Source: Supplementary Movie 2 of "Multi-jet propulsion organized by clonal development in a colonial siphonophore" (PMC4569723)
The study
The authors film colonies of the physonect siphonophore Nanomia bijuga, hand-collected at Friday Harbor, and ask how its many jet-producing members (nectophores, genetically identical clones) work together to move the colony. Nectophores bud near the pneumatophore float at the anterior end and lie in one plane on both sides of a central axis; together they form the nectosome. Behind it trails the siphosome, which carries feeding and reproductive members.

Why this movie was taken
It is one of several recordings of different swimming behaviours of whole, untreated colonies. It is a single greyscale view with no fluorescent marker; the look of the frames fits the paper's bright-field collimated light method. The anterior end is towards the top. Filming in the study was at 1,000 frames per second; the time between frames in this file is not stated. No clock or scale bar is visible in the two frames seen; nectosomes in the study were under 2 cm long.

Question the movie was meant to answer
In this swimming bout, which way does the colony travel, and how do the nectophores change shape and time their contractions relative to one another?

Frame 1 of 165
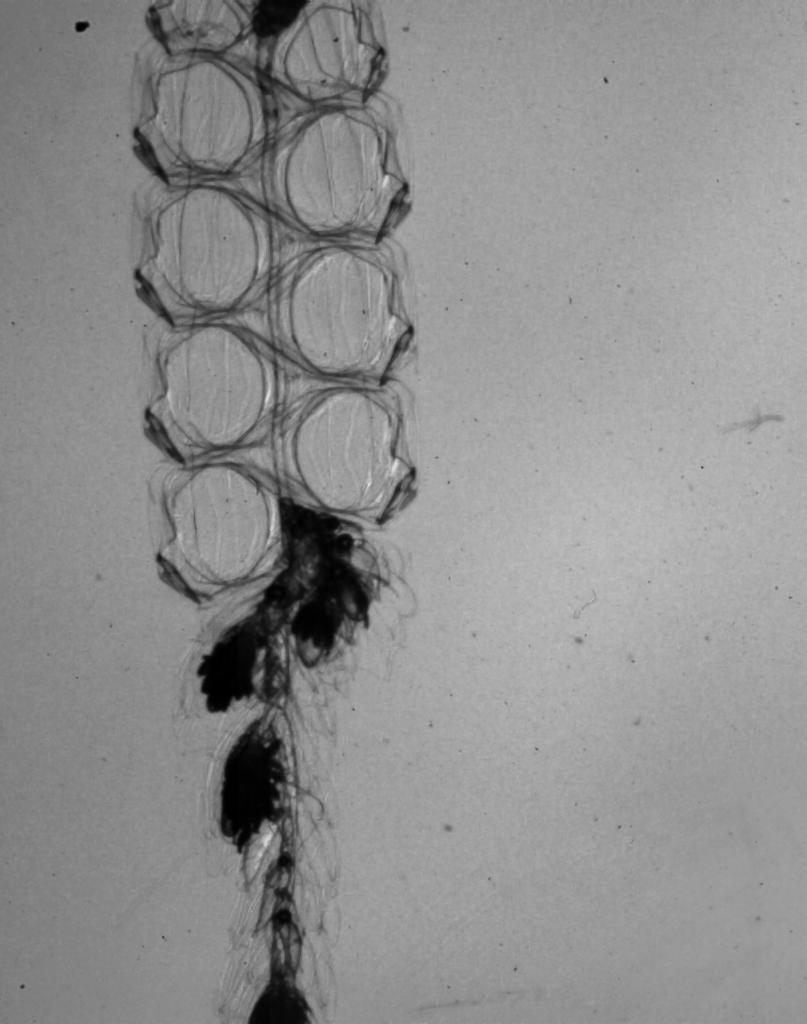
The colony is a chain of clones that divide the labour: nectophores swim, and the siphosome behind them feeds and reproduces. Each nectophore is a muscular bell around a water-filled cavity. When the swimming muscle shortens, water leaves through an opening narrowed by the velum, a flexible muscular flap. The elastic jelly then recoils and the bell refills. Work on *Nanomia* shows that conduction along the stem and between nectophores can recruit bells together or in sequence, and that muscle fibres can redirect the velum to send the jet forward and drive reverse swimming (PMC13327542). The movie tests which pattern this bout uses, through bell timing, jet angle and colony travel.

At present the bells in view look relaxed and full. Their cavities are broad and rounded in both staggered rows; the only smaller bells lie at the front edge of the view, as expected of younger bells near the budding zone, so none looks caught in mid-contraction. Their openings face outward and rearward, marked by dark folded tissue that is probably the velum and bell margin. The siphosome trails nearly straight, with its transparent bracts lying along the stem; the dense clusters are probably feeding polyps with gathered tentacles, which would reduce drag. The colony is probably at rest or between pulses, but a single frame cannot show whether it is coasting.

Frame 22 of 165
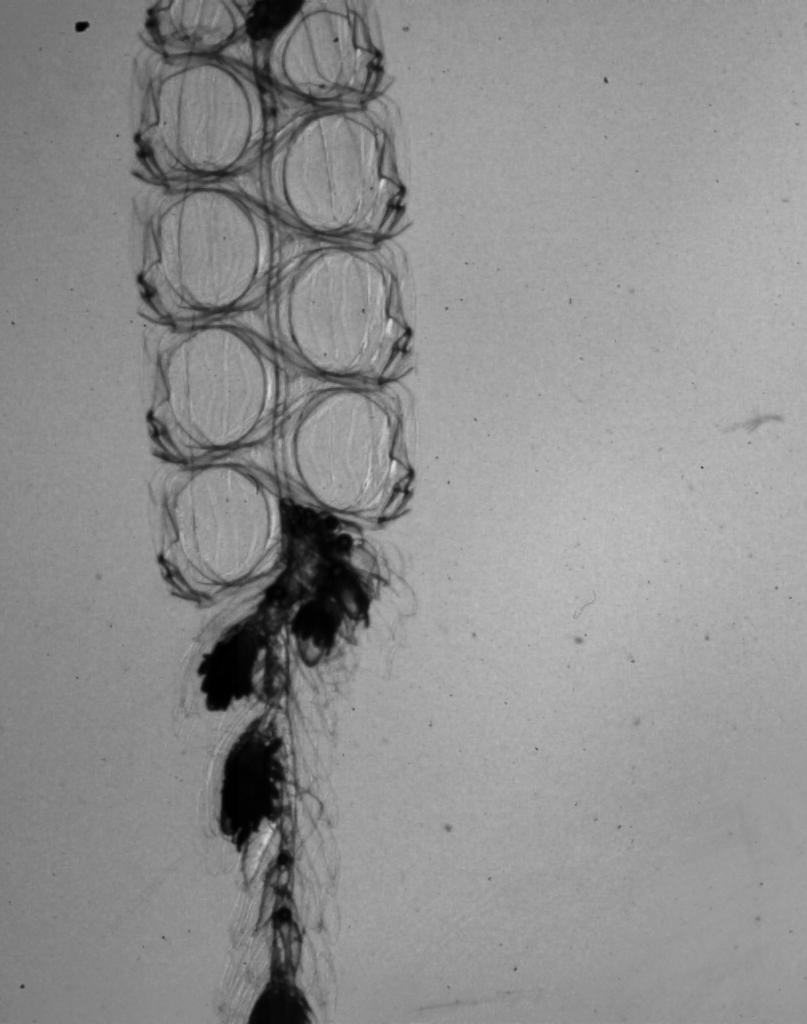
The nectophores are starting a shared contraction, and the tissue that responds most is the flexible velum at each opening. The dark folds loosen in every bell at nearly the same time, about halfway through the interval. The rear lip then pushes out as a thin flap, probably everted velum bulging as cavity pressure rises. This second step is not quite simultaneous: the front bells of both rows put out their flaps a few frames before the bells behind them, and the rearmost flaps are only just appearing. Excitation therefore probably sweeps quickly backward from the front, which fits reports that reverse escapes are set off by stimuli near the float (PMC6784285, PMC13327542), although each bell's own build-up of pressure could add to the delay.

The cavities are still broad and nearly full, with opposite openings only about 2 percent closer together, so little water can have left. The siphosome holds its place and the nectosome shifts rearward by too little to call travel, so the colony was essentially at rest rather than coasting. An outward rear lip could deflect the jet forward for reverse swimming, but early eversion before a rearward jet could look similar.

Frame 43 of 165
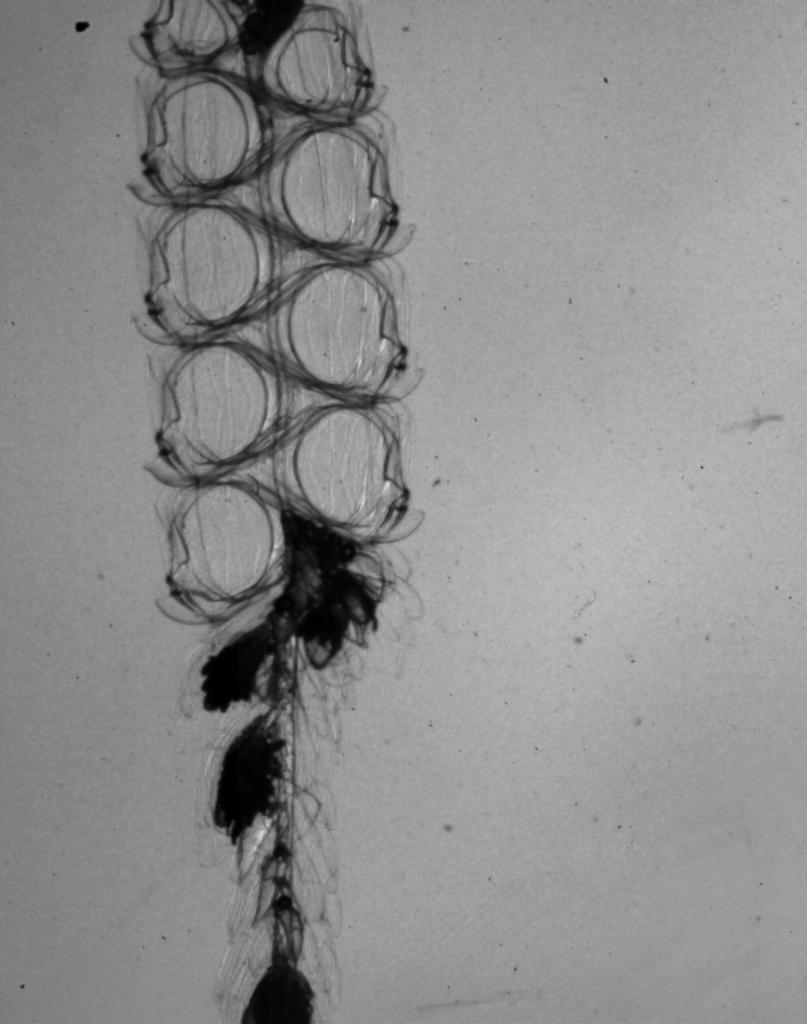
The colony is starting to swim backward: the nectosome moves toward the siphosome by roughly an eighth of a bell length, slowly at first and then faster. This makes the earlier alternative, early eversion before a rearward jet, unlikely. The rearmost bells evert their flaps within the first few frames, so every bell is now engaged. At each opening, the flap on the rear lip lengthens and its tip curls forward before most of the travel. In *Nanomia*, fibres of Claus hold the upper velum so that outflowing water bulges the lower lip into a forward-pointing nozzle (PMC13327542); the same is probably happening here, and the reaction pushes the colony back.

The cavities narrow only modestly, with opposite openings drawing together by about 5 to 8 percent, so the bells are early in their emptying.

The siphosome shortens too. Its rear part begins to creep forward as the flaps evert, before the nectosome has clearly started back, and its front is then carried backward. Pushing from the nectosome could not pull the rear forward, and particles in the water beside it stay still, so a passing current is unlikely. Stem muscle is probably contracting, perhaps recruited by the same excitation.

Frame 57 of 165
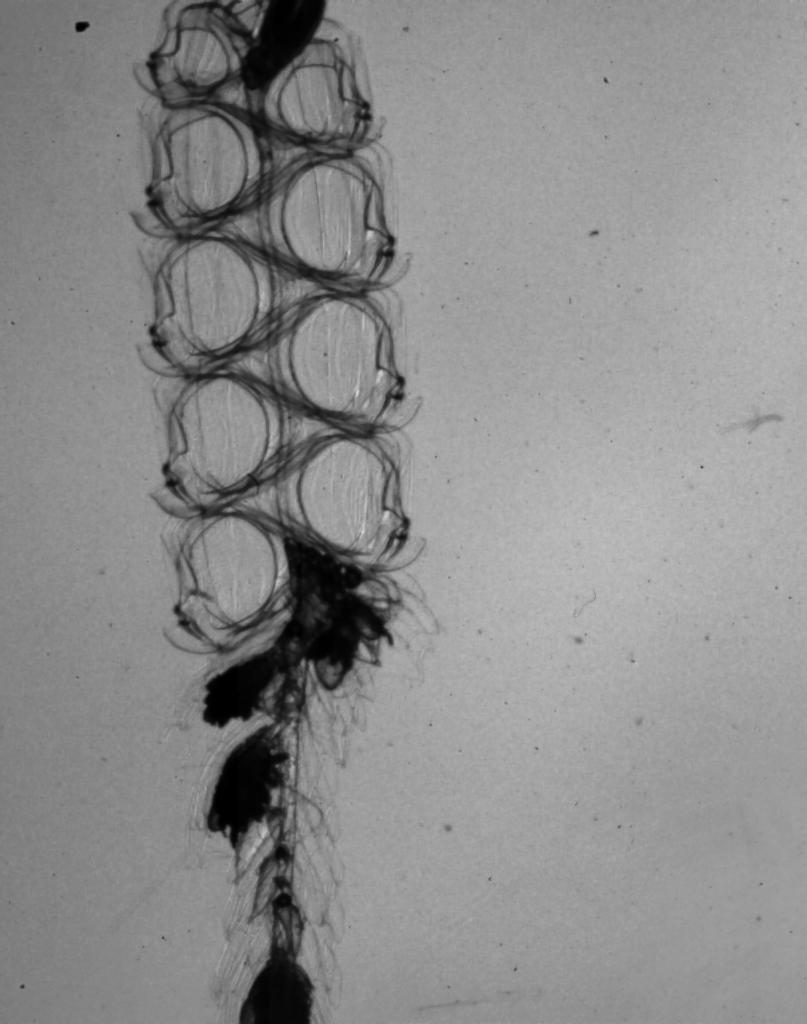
The colony is now in full reverse: its nectophores keep jetting together, and the nectosome moves about another quarter of a bell length toward the siphosome, gaining speed throughout, so thrust exceeds drag. One jet shows itself directly. A particle shoots out beside the opening of the rearmost bell of one row, forward and outward at roughly 50 degrees to the row's outward side, covering nearly a fifth of a bell length per frame. That is over ten times faster than the colony retreats, and it slows by more than half as it moves away. Every flap stays curled forward, so the velum is holding the nozzle that turns this water. Opposite openings draw together by only about 3 percent, so each bell probably gains its thrust by expelling a modest volume at high speed.

Backing up also brings a dense, elongated body into view at the anterior end, probably the gas-filled float, beside smaller bells, as expected near the budding zone.

The siphosome keeps shortening, but now mainly because its front is pushed backward while its rear creeps forward only slightly. Its clusters crowd together and the front bracts splay. Pushing explains much of this, yet the stem stays straight instead of buckling, so its muscle is probably still contracting.

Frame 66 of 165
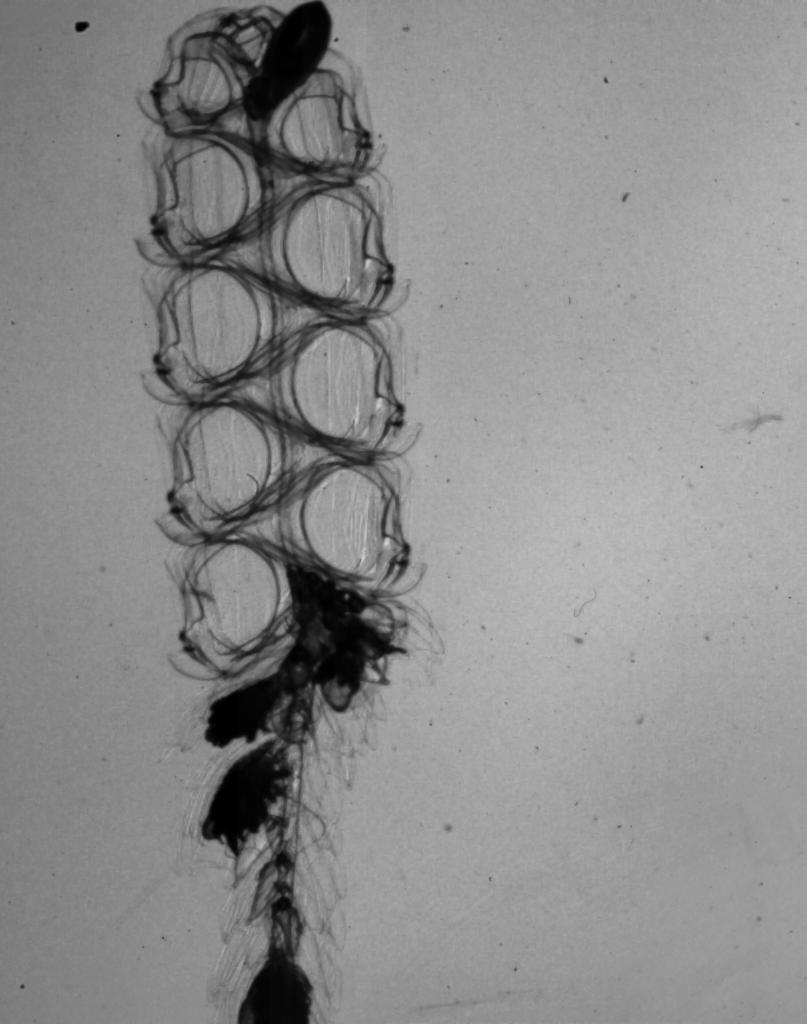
The nectophores are still driving the colony backward, with thrust still above drag: the nectosome moves roughly another fifth of a bell length toward the siphosome, faster than before. The particle launched earlier by the rear bell slows almost to a standstill well out from the front bells, then speeds up again, still forward and outward. At that moment it lies along the forward-outward line from the next bell's opening, so it has probably been caught by that bell's jet. One particle cannot map the flow, but it fits several bells jetting forward at a similar angle. The velar flaps stay curled forward in both rows, and the cavities narrow only slightly, so the bells are probably still sustaining a slow, shared contraction; none visibly refills.

The siphosome now absorbs this travel. Its movement fades from the front clusters backward, and its rearmost cluster stays almost still, so the stem between them shortens. With no forward pull at the rear, pushing by the nectosome probably explains most of this, while stem muscle may only hold earlier shortening.

The float, now fully in view, rides backward with the smallest bells beside it.

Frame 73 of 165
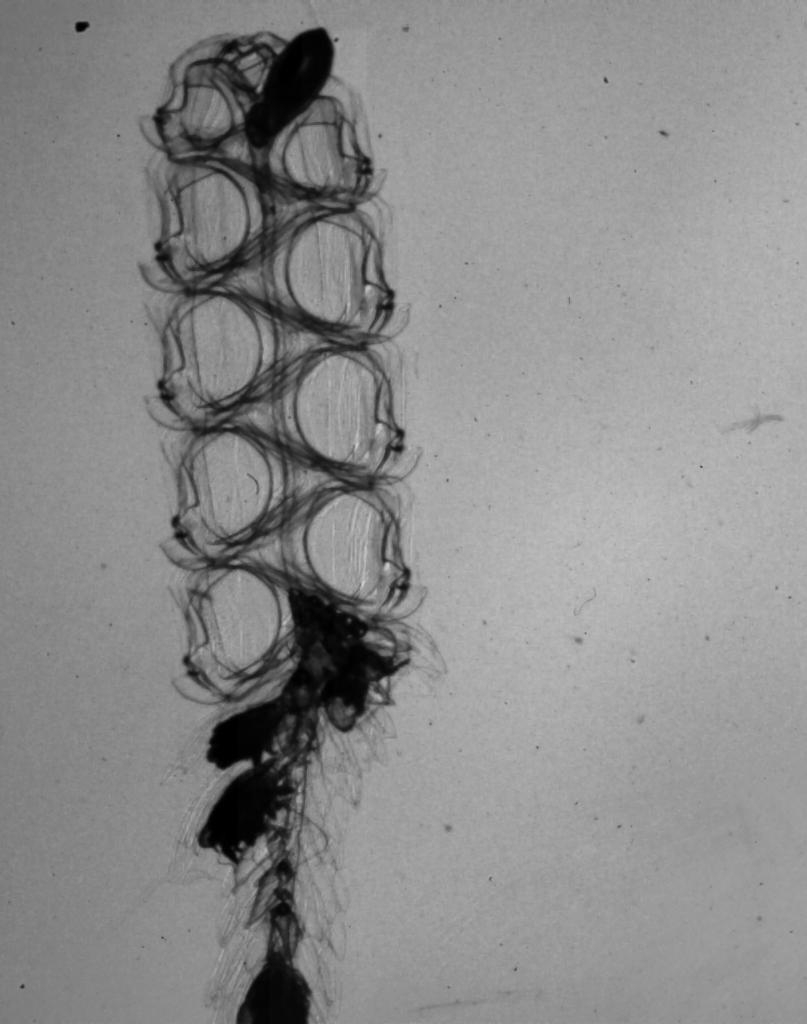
The nectophores still give more thrust than drag removes: the colony backs up by about another fifth of a bell length and keeps gaining speed. The particle beside the front bells speeds up further, then begins to slow, averaging nearly three times the speed at which the colony retreats. That strengthens the case for forward-turned jets, because a colony coasting backward would tend to drag nearby water back with it. The velar flaps hold their forward curl in both rows while opposite openings draw together by about 2 percent. Each bell is probably squeezing a little water through its narrow opening at high speed, with velar muscle fibres staying tense.

No bell visibly drops out or starts refilling, so the shared contraction continues. In the siphosome, the front cluster is pushed back until it overlaps the next, which tilts outward, while the stem behind moves much less and the rearmost cluster barely shifts. This favours passive compression by the nectosome over fresh shortening of stem muscle.

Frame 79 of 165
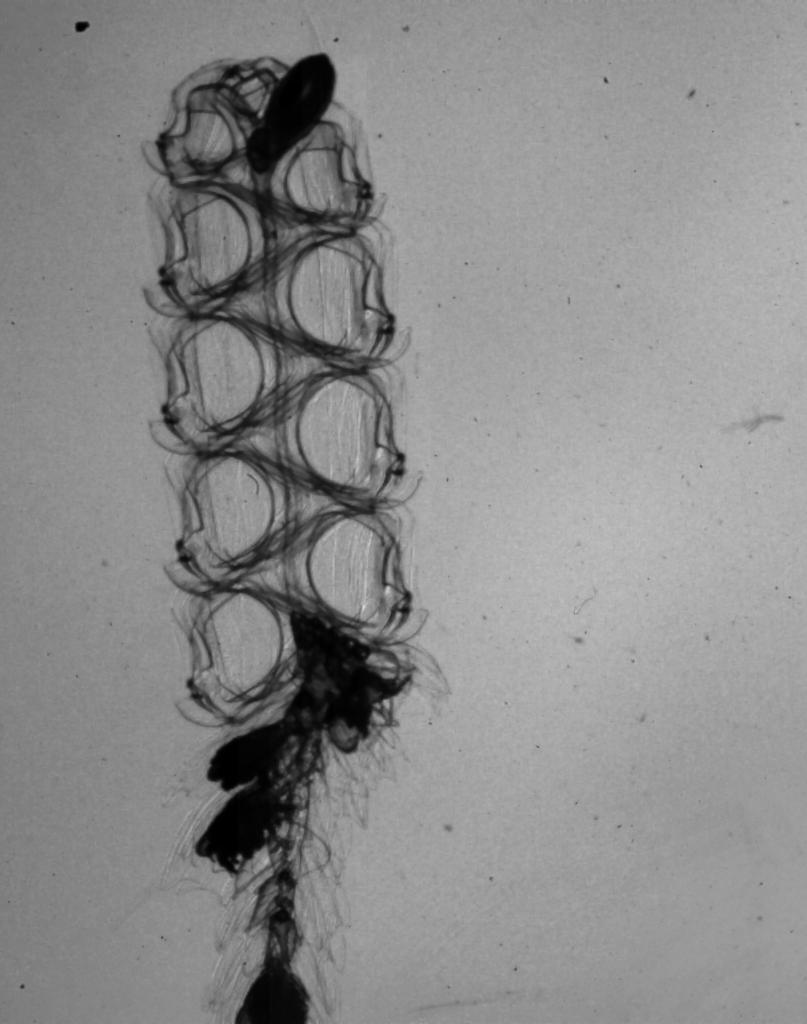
The nectophores are still in the same sustained reverse pulse, and thrust still exceeds drag: the colony backs up by about another sixth of a bell length and is roughly a tenth faster than in the last interval. The velar flaps keep their forward curl in both rows while opposite openings draw together by 1 to 2 percent. Each bell is therefore still squeezing out a little water. None has visibly relaxed or begun to refill.

The particle beside the front bells still drifts forward and outward faster than the colony retreats, but it loses about a third of its speed. It is moving farther from the openings, where a jet spreads and mixes with still water, so its slowing probably does not mean that thrust is fading.

The siphosome keeps taking up the travel. Its front cluster moves almost as far as the nectosome, the clusters behind it move progressively less, and the rearmost now slips back about a fifth as far. The stem stays fairly straight as its members crowd together, which again fits passive compression against a trailing body held back by drag and inertia.

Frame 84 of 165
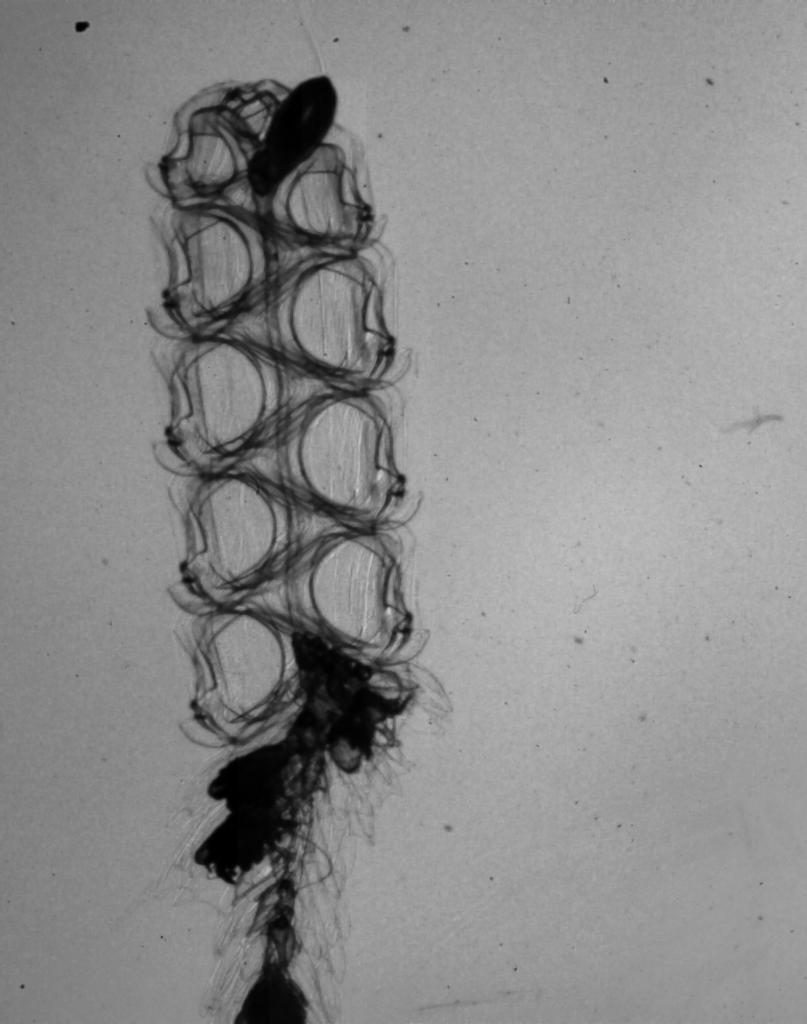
The nectophores are still in the same long reverse pulse: the nectosome backs up by about another sixth of a bell length in fewer frames, so the colony is still gaining speed and thrust still exceeds drag. The velar flaps remain curled forward along both rows and the cavities narrow only slightly, so swimming and velar muscles are probably both still active. No bell has visibly begun to refill.

The particle ahead of the front bells keeps slowing, and now drifts more outward than forward, at only about the colony's own speed. It is probably leaving the jet for spreading, mixed water, so it no longer reports thrust well.

In the siphosome, the two side clusters close up until they touch, because the forward one is pushed back farther. The rearmost cluster keeps slipping backward, about a quarter as far as the nectosome. As the slack between members is used up, the stem probably transmits more of the push to the rear, which fits passive compression.

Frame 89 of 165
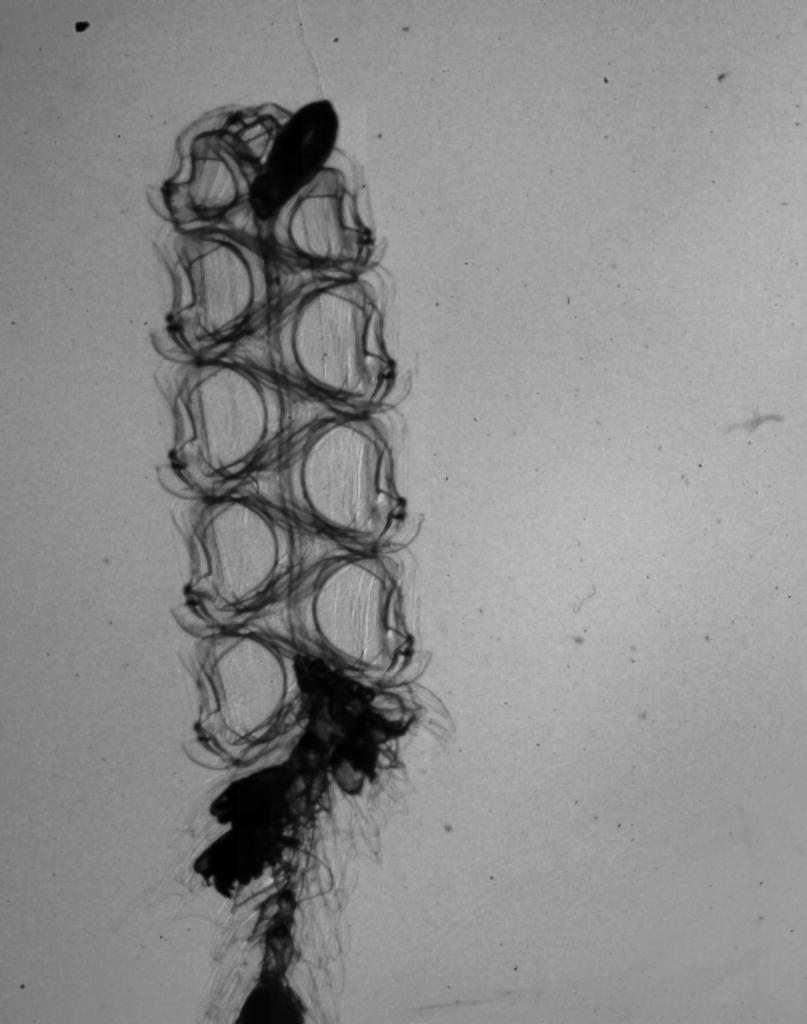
The nectophores are still in the same sustained reverse pulse, and thrust still exceeds drag. The colony backs up by roughly another sixth of a bell length in the same number of frames as before, slightly faster again. Opposite openings draw together by only 1 to 2 percent and the velar flaps stay curled forward along both rows, so the swimming and velar muscles are probably both still active. No bell has clearly relaxed or begun to refill, and no wave passes along the rows.

The particle ahead of the front bells keeps slowing and now drifts mainly outward, slower than the colony retreats. With the colony still speeding up, this supports the view that it has left the jet rather than that thrust is fading.

In the siphosome, the push now reaches farther back. The forward side cluster moves almost as far as the nectosome and presses into its neighbour, which moves about half as far. The rearmost cluster slips backward more clearly, about a quarter as far as the nectosome, as expected if the compressed stem is passing on more of the load.

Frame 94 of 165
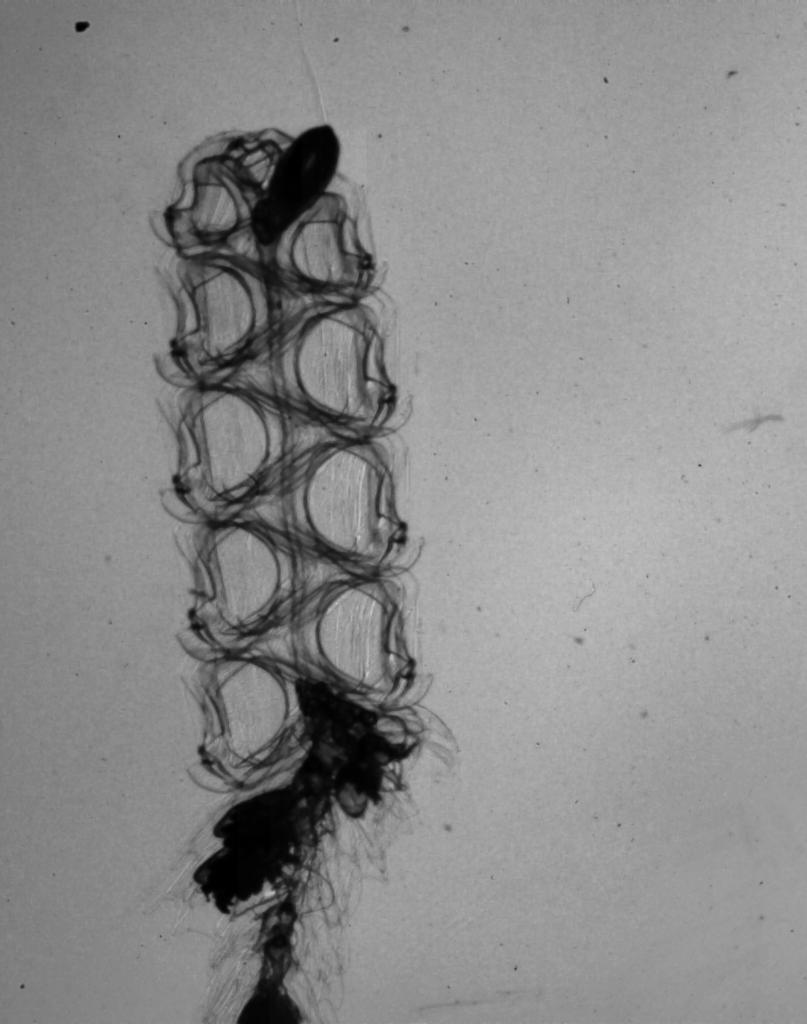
The nectophores are still sustaining the same reverse pulse, and the colony backs up by about another sixth of a bell length, still gaining a little speed. Thrust therefore still exceeds drag, though by less than before. The velar flaps keep their forward curl along both rows. Opposite openings draw together by 1 to 2 percent, on both sides alike, so the swimming muscle is still shortening slowly while velar muscle probably holds the nozzle shape. No bell has clearly begun to refill, and no wave passes along the rows.

In the siphosome, the forward side cluster is pushed into its neighbour until the notch between them almost disappears and they look like one mass. The front of the siphosome moves with the nectosome, but the rearmost cluster slips back much less. The stem is therefore still shortening between them, so the push is only partly transmitted and the trailing members still cushion it, as passive compression would predict.

